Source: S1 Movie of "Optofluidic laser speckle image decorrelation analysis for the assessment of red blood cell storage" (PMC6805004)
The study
The authors draw blood from Sprague Dawley rats, keep the red blood cells (RBCs) refrigerated at 4°C for up to 42 days, pull them through a transparent microfluidic channel (1 mm wide, 45 µm high) and record laser speckle to test whether it can be used to assess stored blood.

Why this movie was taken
It compares two storage ages. Top panel: fresh RBCs. Bottom panel: RBCs stored for 35 days. Samples are washed RBCs resuspended in platelet-free plasma at about 45% hematocrit. There is no stain: a 532 nm laser shines through the channel, and the grey grains are speckle, an interference pattern of scattered light, not individual cells. Changes in the pattern over time reflect movement of the scatterers. The bar between the panels is a player slider. The camera took 1,250 frames per second (0.8 ms exposure); the caption says "real-time display", but how movie frames map to camera frames is not stated, and no clock is printed. Scale bar 100 µm.

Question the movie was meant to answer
How does the speckle pattern change over time in each sample, and does this differ between fresh and stored RBCs?

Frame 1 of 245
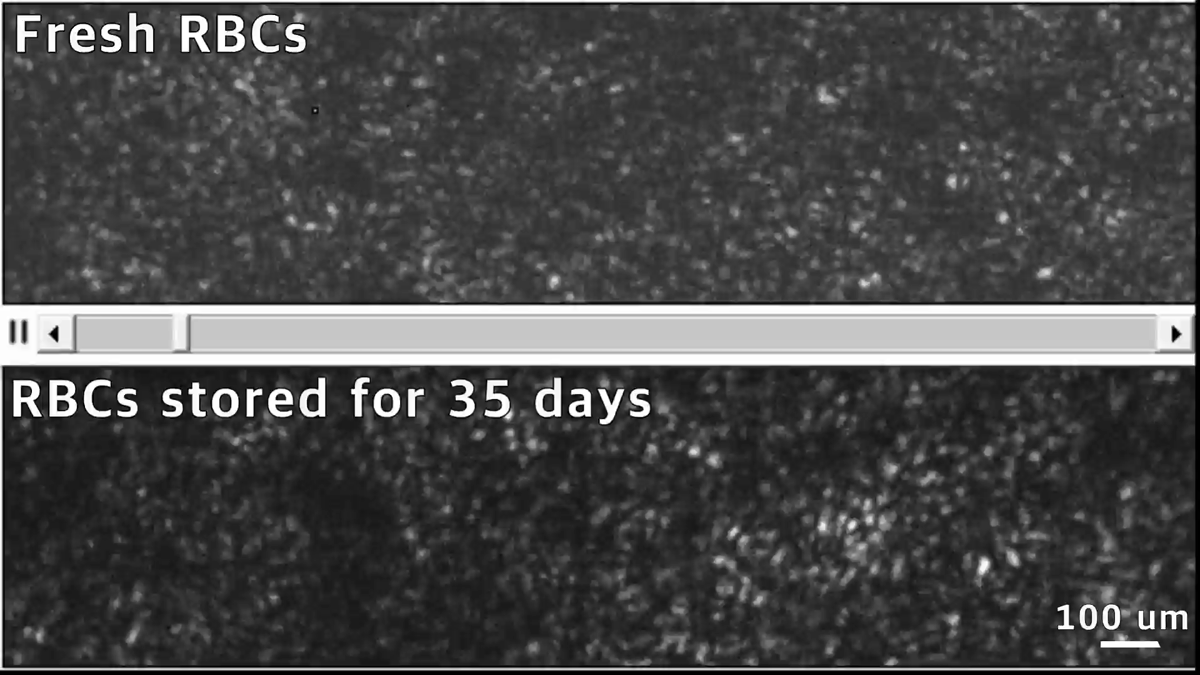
Both panels hold dense suspensions of rat red blood cells in platelet-free plasma, at about 45% hematocrit, close to that of whole blood. Each cell is a haemoglobin-filled disc, roughly 6 to 7 µm wide in rats, whose spectrin-actin skeleton lets it bend and recover. Plasma proteins such as fibrinogen can also bridge neighbouring cells into loose, shear-reversible stacks. In a 45 µm deep channel, light crosses several layers of cells, and the haemoglobin-rich cytoplasm bends it more than plasma does, so any cell that moves, tumbles, deforms or joins a cluster rearranges the interference pattern.

Work on refrigerated blood, mostly human, shows that stored cells lose ATP, shed membrane vesicles, become spherical and usually stiffen (PMC8530101). The experiment asks whether such changes alter how quickly the speckle loses its memory of itself.

At this moment both suspensions scatter enough light to give fully grainy speckle. The stored cells' grains stand out more, with bright ones clustered in one region against a darker background. Most of that difference is a paler, uniform grey floor in the fresh panel: above its own floor, each pattern varies by about three quarters of its local brightness. The muted fresh look therefore probably reflects display level or stray light rather than faster cells blurring their speckle. One frame cannot show motion, so flow and cell dynamics remain unknown.

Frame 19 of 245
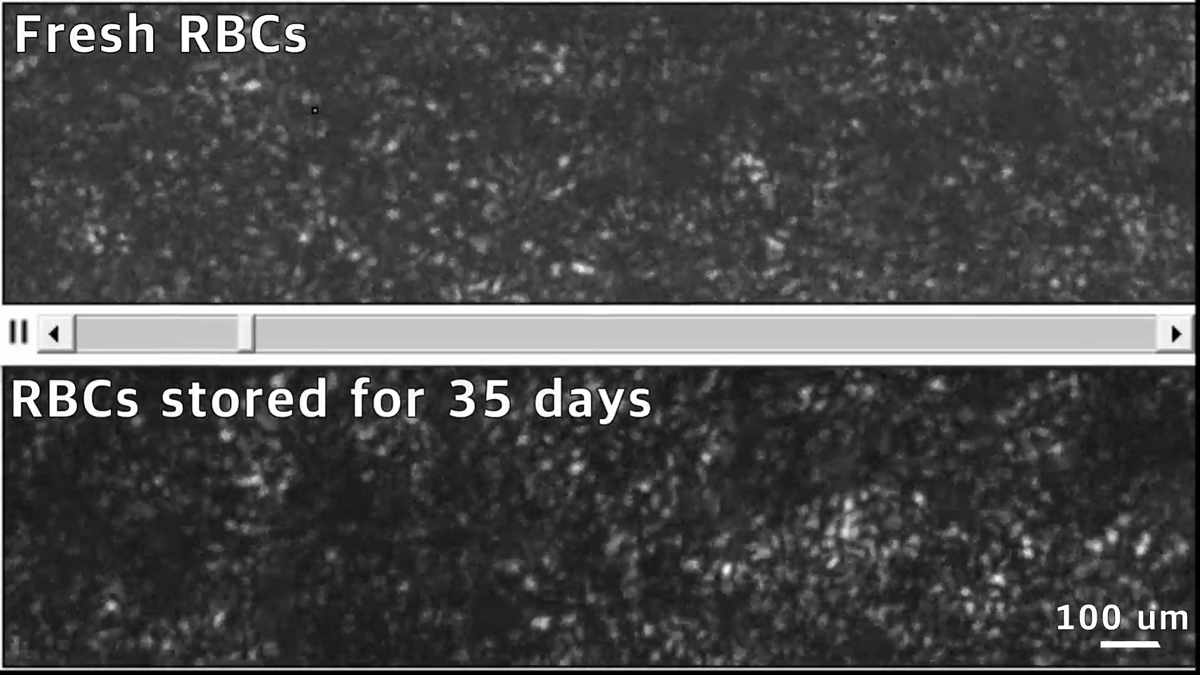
Both red cell populations are being carried along the channel while they rearrange, and the fresh cells rearrange faster. Each panel shows a new image every third frame, so both have updated six times by frame 19. After one update the fresh pattern still matches its starting arrangement with a correlation of about 0.25, and after two almost nothing is left. The stored pattern keeps about 0.6 after one update, 0.2 after two and under 0.1 after three. Because the pattern depends on differences in light path through the cell layers, displacements much smaller than a cell can reshuffle it. Flow carrying cells past one another, tumbling and bending, or stacks forming and breaking could all contribute.

By eye the grains mostly brighten and fade in place. Yet successive images match best when shifted a micrometre or two along the channel, in the same direction in both samples, as expected if flow drags the pattern a little before it dissolves. This gives a flow direction, but not a cell speed.

The stored cells' slower turnover could come from slower flow or from stiffer, less mobile cells. Their broad bright region stays put while its grains turn over, favouring uneven illumination or fixed optics over a travelling cell cluster.

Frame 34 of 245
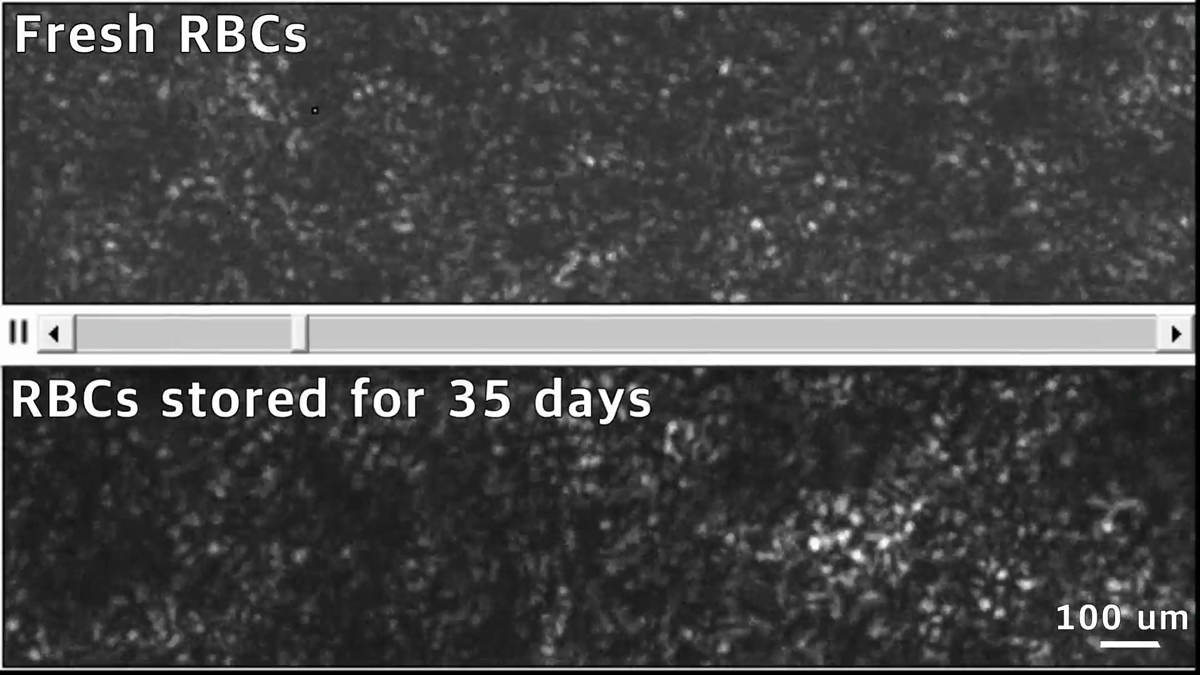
Both red cell populations keep rearranging steadily, with no sign of either settling into a static pack. Over five updates each, the fresh cells carry only about a quarter of their pattern into the next image, so isolated bright grains usually flash up and are gone. The stored cells carry over nearly six tenths each time and turn over completely only across several updates. Obliquely stretched grains in their brightest cluster stay partly recognisable from frame 24 to 27, a smaller neighbouring cluster reshapes without vanishing through 31, and by 34 the brightest region holds a stronger, newly formed set of grains. Both patterns still creep along the channel in the same direction as they dissolve.

This fits stored cells shifting, tumbling or bending less between images, because they flow more slowly, are stiffer or remain together in aggregates. Slower flow is a strong candidate: in the companion movie of the same comparison, the edge of the fresh suspension advances through the channel about twice as fast as that of the 35-day suspension, assuming both panels there play at the same rate. Neither sample pauses here. Frames that look unchanged are the same image held for three frames, and the two panels switch one frame apart.

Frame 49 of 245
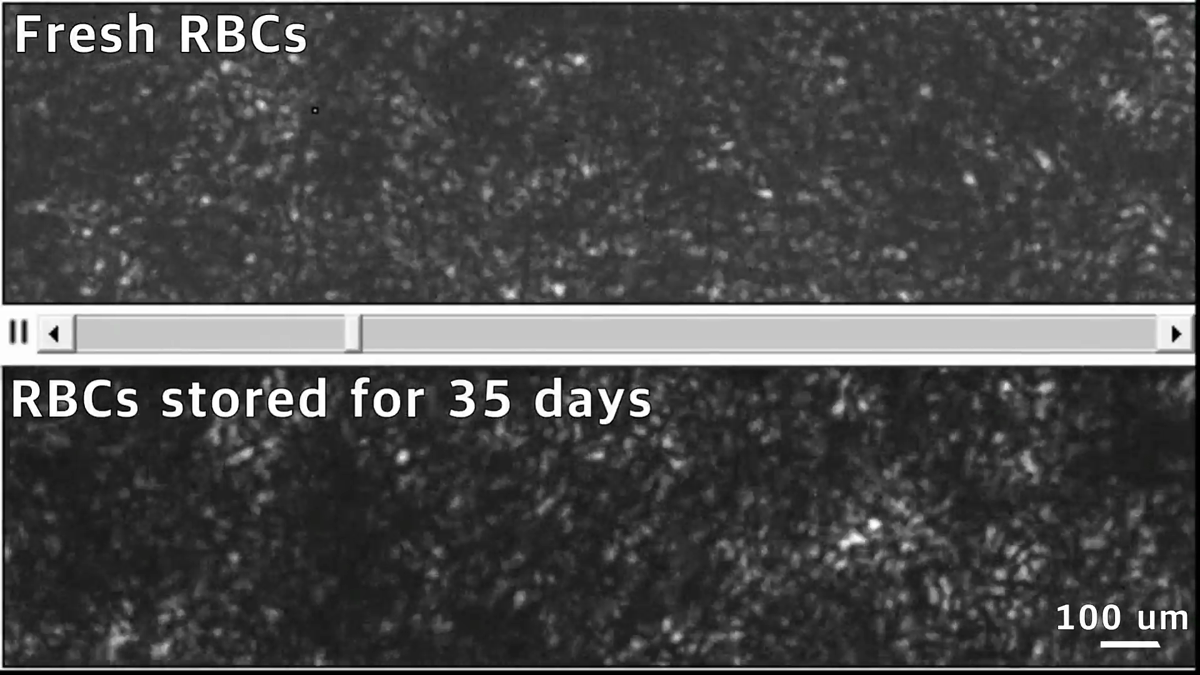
The stored cells go on reorganising step by step. Their brightest region peaks around frames 37 to 39, when a hooked chain of bright grains forms. The chain is shorter but recognisable at frame 41, only a faint remnant is left at 44, and by 49 a different arrangement has replaced it. It fades nearly in place, as expected if neighbouring cells shift or turn until their light paths no longer match, before flow can carry the pattern far. Slow flow, stiff cells or lasting aggregates could each allow such gradual loss.

The fresh cells also retain some structure for one update: one bright grain survives from frame 37 to 39, and an isolated bright patch formed by about 40 stays recognisable to 44 before it is gone. Such survivors are fewer, because the fresh pattern keeps about a quarter of its arrangement per update against nearly six tenths in the stored sample. Both samples updated five times here, so the comparison is even and the difference is large. The stored cells' brightest region has become dimmer and more diffuse by 49, and both populations remain mobile.

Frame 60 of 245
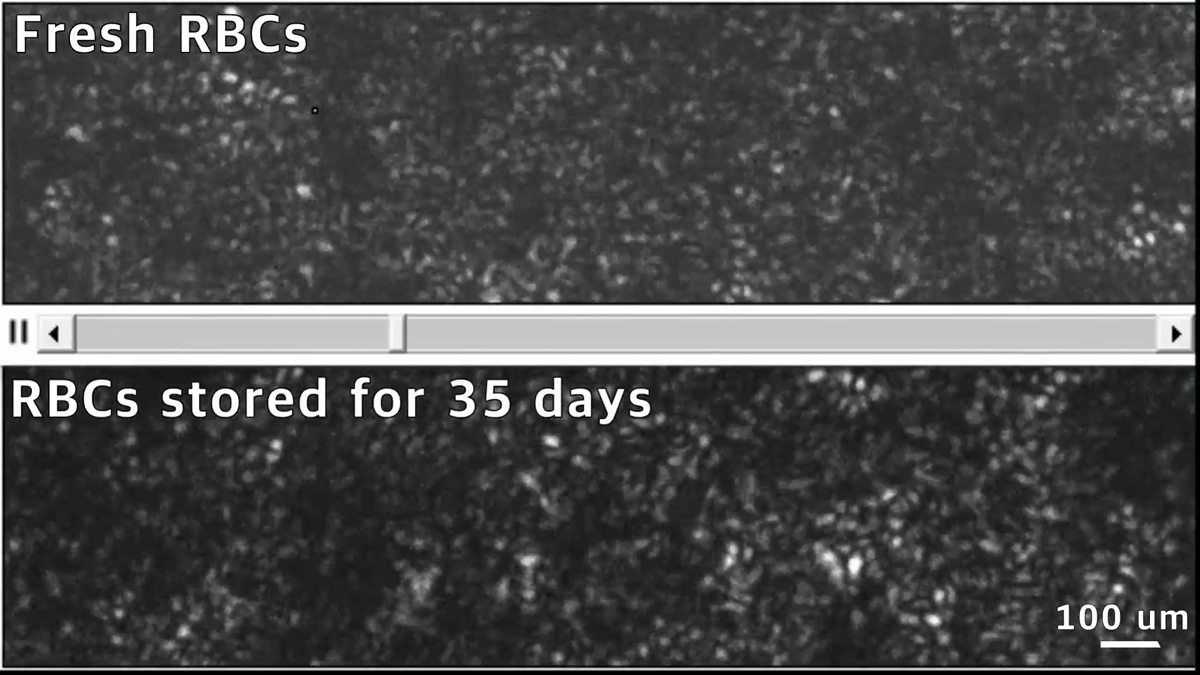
The stored cells keep more than half of their arrangement from one new image to the next, while the fresh cells lose most of theirs. In the stored sample, the bright pair in the strongest region dims and reshapes at frame 53 and is replaced by 55. Several patches formed at 55 remain recognisable at 58, even as the central grains brighten into a new pair. The fresh cells show little such carry-over: a group bright at 51 is gone by 55, and the patterns at 58 and 60 are largely new.

A smaller change in cell position, tilt or shape between images leaves this memory. In flow experiments elsewhere, speckle lifetime varies inversely with flow speed and also depends on scatterer size and concentration (PMC4850477). In a closely similar suction-driven channel, viscosity was examined as another influence (PMC6848072). Slower flow is therefore both a rival to stiffness and a possible result of it, because stiff cells can make a dense suspension harder to pull through a narrow channel. Both panels refresh at the same steady rate, so counting movie frames does not lengthen the stored cells' apparent memory.

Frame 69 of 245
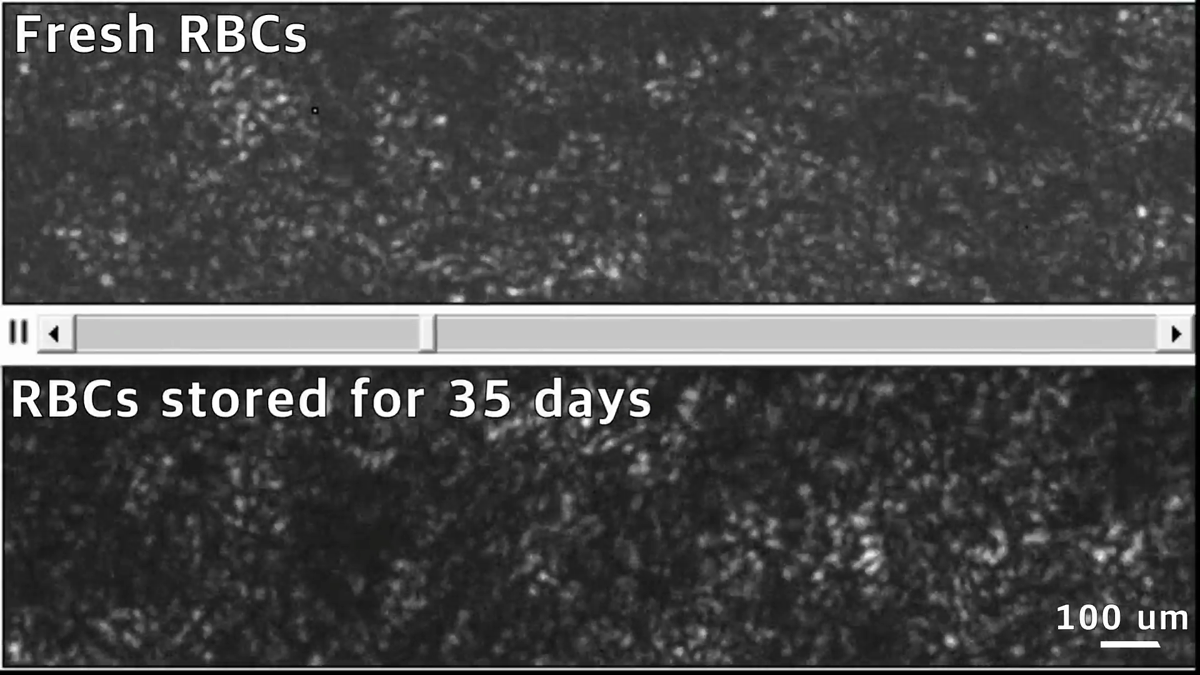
The stored cells again keep part of their arrangement at every update, although the loss falls unevenly from place to place. From frame 60 to 61 their brightest pair dims and reshapes while nearby grains persist, so cells there probably shifted or tilted only slightly. By 65 that pair and a ring-like grain formed at 61 are gone, and little of that neighbourhood is recognisable. At 67 a chain of grains again partly survives, although the short bright bars beside it have been replaced.

The fresh cells lose most grain detail at each change (by 63, 66 and 69), though one broad region brightens repeatedly, probably because of illumination or packing. Each sample updates three times here.

Across the whole stored panel the carry-over stays close to six tenths at all three updates, including the one that clears the brightest pair. The flow is therefore not stopping and starting. A local patch that holds or vanishes is mostly the chance behaviour of random speckle, in which a few grains happen to outlast their neighbours. Stiffness cannot be separated from flow.

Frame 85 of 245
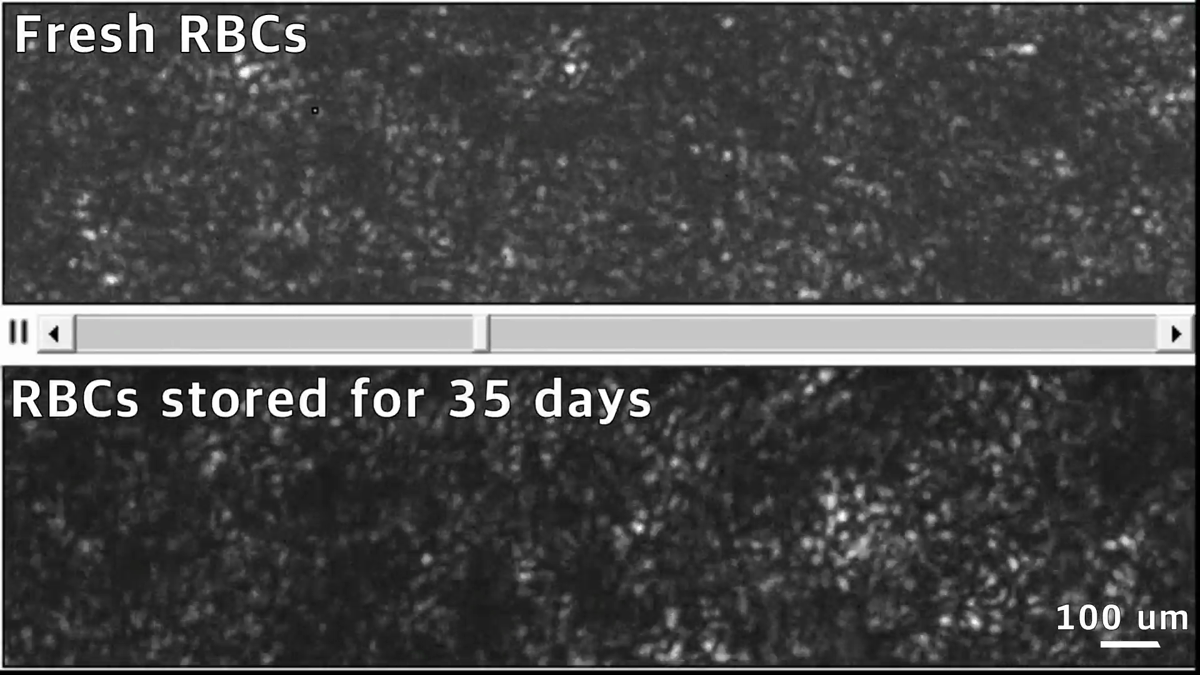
The stored cells are rearranging gradually, so part of their interference pattern outlasts several updates. Their brightest cluster keeps its slanted bars from frame 69 to 72 and is only partly recognisable at 74. Nearby, an elongated streak is faint at 77, strong at 80, fading at 82 and gone by 85. It brightens and fades with little visible travel, as expected if cells along those light paths shift or tilt slightly and the match is lost before flow has moved the pattern by more than a few micrometres. By 85 a new cluster fills the same bright region.

The fresh cells lose most detail by 77, but one bright grain survives from 77 to 80, and a few broader patches seem to carry over from 82 to 85. They too have some memory, just less of it: about a quarter of the pattern passes to the next image, against nearly six tenths in the stored sample.

The interval happens to catch six stored and five fresh updates, but the spacing between images is the same in both panels, so step length does not explain the difference. Slower flow, lasting aggregates or stiffer cells all remain possible.

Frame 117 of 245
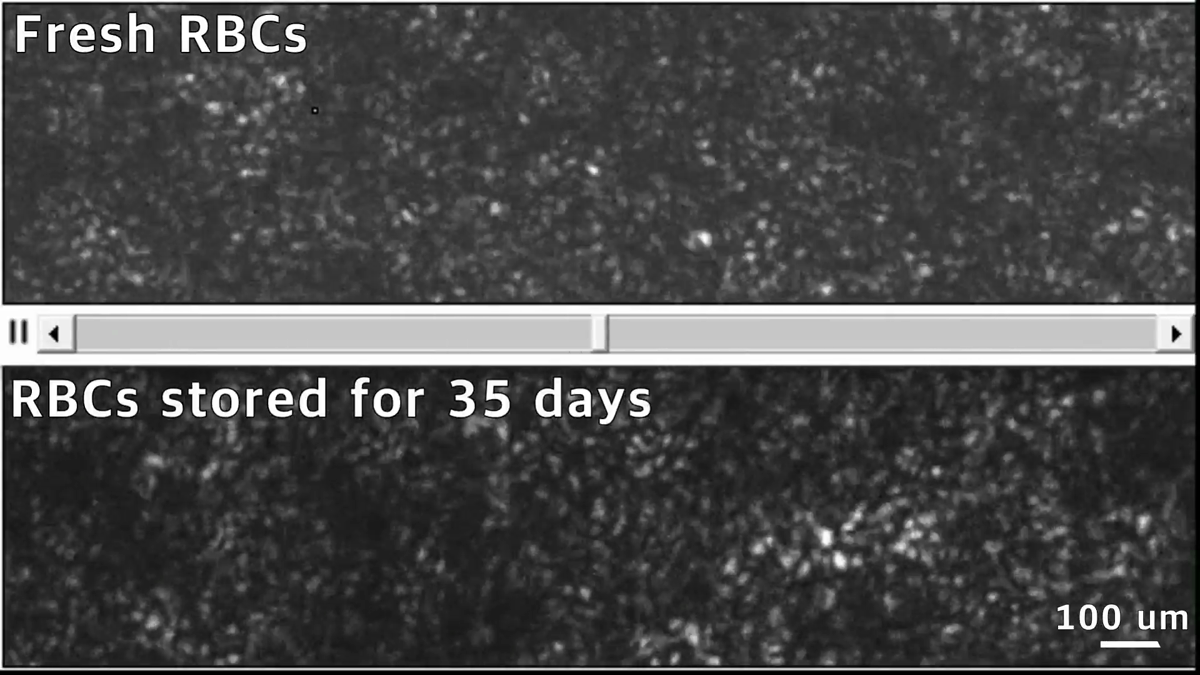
The stored cells keep rearranging at an unchanged pace, losing an arrangement over a few updates. Between frames 85 and 90, a single update, their brightest cluster keeps its upper grains while the bars below intensify, and a slanted streak nearby also survives, so cells along those light paths probably shifted or tilted only a little. By 96, two updates later, the cluster has been largely remade, and by 101 it has given way to a more diffuse pattern. One grain position is bright at 101, 106 and 112 while its neighbours change. These views span four updates, so chance recurrence is as likely as survival.

The fresh cells lose nearly all recognisable grain detail by 90 and at each later look. This is expected, because their pattern has almost no correlation left after two updates.

In both samples, broad bright regions stay put as their grains turn over, again favouring uneven illumination or fixed optics over travelling cell clusters. Neither population speeds up or slows down, and both patterns still creep along the channel in the same direction. The steady pace suggests steady pumping rather than clogging or cells settling out. Slower flow, aggregates and stiffness remain inseparable.

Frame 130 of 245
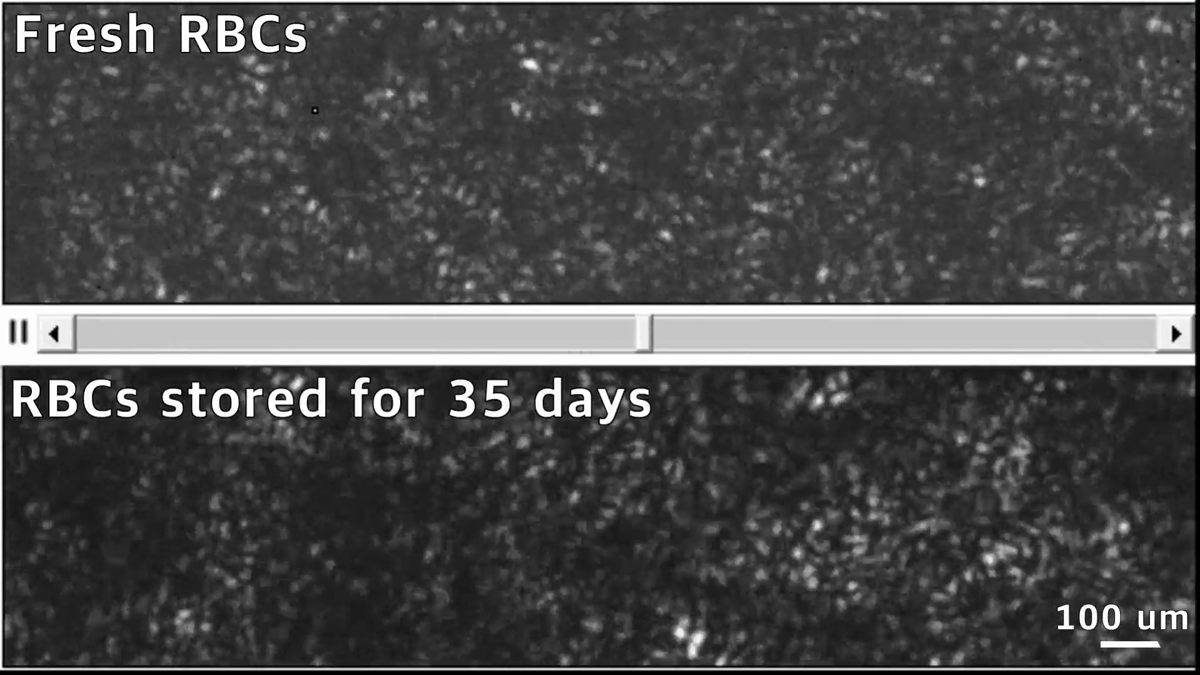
The stored cells are rearranging in overlapping stages, with cells along different light paths losing their old arrangement at different times. In their brightest region, the upper of two strong grains reshapes from frame 117 to 119 while the lower fades. Slender streaks present at 121 partly survive to 126, then are largely replaced by 128. Meanwhile a cluster of slanted bars near one edge appears at 126, strengthens at 128 and remains at 130. Cells there probably shifted or tilted only slightly, or stayed together in an aggregate, while others reorganised. Fully random speckle would also show some such local differences.

The fresh cells lose most fine detail at each change, but single bright grains appear to survive from 119 to 121 and from 123 to 126, one update each. This matches a pattern that keeps about a quarter of itself per update, against nearly six tenths among the stored cells. The stored cells' longer memory is consistent from one update to the next, but slower flow, aggregation and stiffness are still inseparable.

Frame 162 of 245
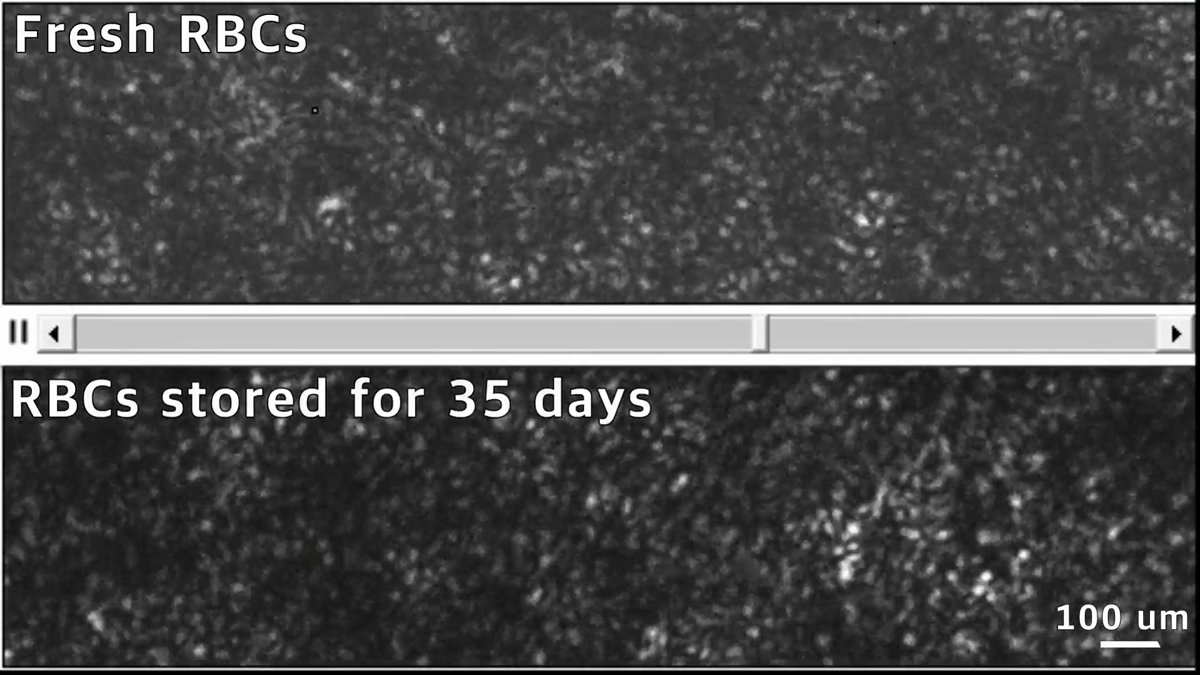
The stored cells go on turning over at their usual steady rate. From frame 130 to 135, a single update, the slanted-bar cluster near the channel-image edge and a cluster above the main bright region both stay recognisable, so cells along those light paths probably shifted or tilted only slightly. By 141, two updates later, both have largely gone, and at 146 the bright region is diffuse, with little earlier detail. A compact group then forms by 151, is remade at nearly the same place by 157, and partly survives the single update to 162 as its bars intensify, while a slanted streak beside it fades. None visibly travels far.

Views one update apart look alike and views two updates apart mostly do not. This is what a steady loss predicts, with nearly six tenths of the pattern kept after one update and about a fifth after two, so the cells need not be alternating between slow and fast phases.

The fresh cells keep little grain detail between any of these views, though one broad patch brightens repeatedly, again suggesting illumination or packing. Stiffer cells, persistent aggregates and slower flow remain possible reasons for the stored cells' longer memory.

